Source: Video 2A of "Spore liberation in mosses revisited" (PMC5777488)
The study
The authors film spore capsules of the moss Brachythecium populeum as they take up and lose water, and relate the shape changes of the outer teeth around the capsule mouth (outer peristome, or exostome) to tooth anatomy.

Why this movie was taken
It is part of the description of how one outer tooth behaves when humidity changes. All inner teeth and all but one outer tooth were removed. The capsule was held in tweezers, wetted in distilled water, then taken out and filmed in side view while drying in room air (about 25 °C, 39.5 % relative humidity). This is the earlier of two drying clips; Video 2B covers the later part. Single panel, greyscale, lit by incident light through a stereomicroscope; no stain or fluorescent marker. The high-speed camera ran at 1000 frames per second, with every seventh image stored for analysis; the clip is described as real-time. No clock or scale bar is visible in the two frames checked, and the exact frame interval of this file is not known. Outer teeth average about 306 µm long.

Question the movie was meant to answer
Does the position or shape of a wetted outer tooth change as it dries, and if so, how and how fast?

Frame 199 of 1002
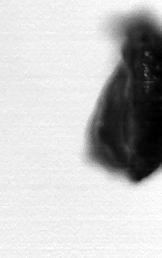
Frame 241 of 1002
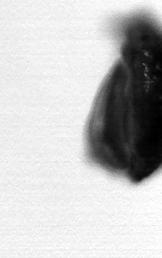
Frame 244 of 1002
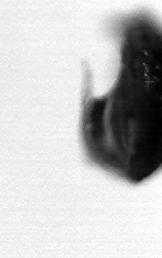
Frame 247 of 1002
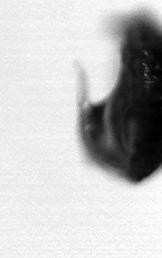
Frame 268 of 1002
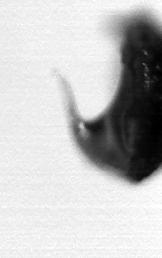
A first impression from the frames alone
Capillary latch: the drying tooth is held by water, then snaps free. Seen: the tooth edge bows slowly for about 240 frames, and then its tip separates within three frames (241-244), leaving a concave meniscus between tooth and capsule. The base stays fixed and the swing slows at once. Inference: bending builds up against capillary adhesion and is released when the bridge ruptures. The peristome would then open by a threshold event as well as by gradual hygroscopic bending. In nature this could delay opening until liquid water has gone, or give loose spores a small kick. Neither use is shown here.

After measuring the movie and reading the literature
Water film probably pins, then releases, moss tooth
In one filmed drying event, the single tooth left on a wet moss capsule peels away from the capsule mouth in small jerks and then springs free within about four frames; trapped water was probably holding it, but the test without liquid water has not been done.

No control without liquid water exists in these files, so what held the tooth is inferred from 1 event in 1 tooth. 0 of 5 other movies opened repeat it.

The event itself is real. Between frames 241 and 245 about 2,000 pixels change strongly per frame pair, against a median of zero and around 100 in the later outward flick. The capsule does not move, and intermediate positions are recorded. Two details alter the first reader's account. The tooth is peeled away progressively, its outline leaving the capsule ever nearer the tip, with a smaller jerk at 195-199. And at frame 243 the tip lifts while water still spans the gap. Tip contact fails first and the water then shrinks to a basal meniscus; a rupturing bridge is not what triggers it.

Why think water held the tooth? Without a meniscus, submerged (Video 1, Fig. 2) or in 98.6 % humid air (Fig. 5), teeth stand roughly 20-38 degrees off the mouth (read by hand, orientations only roughly matched). This one lies at about 4 degrees, then springs to 22 and soon 32. I give capillary pinning about 72 %. A tip snagged on cut inner teeth is the main rival.

Several results go against a simple version. The tooth passes the wet rest angle with water still at its base and continues to 57 degrees, so elastic recoil alone is not enough and wall drying may contribute. The intact capsule in Video 3B opens about 100 s after its shiny film thinned, with no visible bridge. My force estimate spans success and failure. The frame interval is uncertain (about 12 to 21 ms).

After release, tip angle and meniscus position level off together near frames 500-520, a plateau follows, and near 700 the tooth begins the S-shaped flick without visible free water. Drainage may pace a movement that the paper assigns to wall shrinkage. Two smooth, geometrically linked curves cannot show this.

The paper partly covers the finding: it says that teeth flick only after the droplet evaporates. Its Fig. 3A begins with the tooth already free, so the pinned stage and release are omitted, and I found no capillary explanation in it or in three moss papers searched by word. Capillary sticking of wet slender parts is familiar physics; this would be a new example. A kick to spores has no support. Drying from saturated vapour, or from surfactant solution, would decide it.

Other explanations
1. Mechanical snag of the tip on cut inner-tooth stumps, debris or far rim, possibly helped by water: about 15 %. For: last contact is at the tip, tip lifts before the water breaks, inner teeth were cut out. Against: gradual peeling with earlier jerks.
2. Hygroscopic shrinkage as the main driver of the snap: about 10 %. For: the tooth overshoots the wet rest angle. Against: still wet; the paper's flick comes some 470 frames later and is slower. As a contributor to load and to the slow opening it is NOT excluded.
3. Elastic snap-through of the tooth: about 2 %. No curvature reversal seen.
4. Splice, dropped frames, capsule movement: about 1 %; intermediate frames present, capsule still.

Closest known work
Nearest opened: PMC5777488, the source; same movie, opening after droplet evaporation, hygroscopic flick. Left as new: the pinned stage, jerks, fast release and a capillary reading. Opened by word search only: PMC10656297 (Regmatodon peristome movement), no capillary, film or droplet passage; PMC6303758 (humidity thresholds in nine mosses) and PMC11282784 (peristome ultrastructure), no match for the terms searched. Abstracts only, not opened: PMC6936275 (force of an evaporating capillary bridge between plates) and PMC5895805 (snap evaporation of droplets); related physics, no flexible biological part. Sticking of wet slender structures is established physics (knowledge, not tested). Goebel, Steinbrinck, Lazarenko, Ingold and Johansson were seen only through the source; they may describe this.

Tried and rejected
Splice or drift: rejected. Release equals the paper's flick: rejected, about 470 frames apart. Recoil to the wet rest shape as the full account: withdrawn, since the tooth continues to 57 deg. Bridge rupture as the trigger: not supported, tip lifts first. Tip angles before 245 and after about 815: discarded (tracker hits its mask). Video 3B as a repeat: rejected, 10-s frames. Spore kick: no spore seen leaving in the frames viewed; dissected capsule; unsupported. Meniscus-angle correlation as proof of cause: rejected. Force balance: undecided.

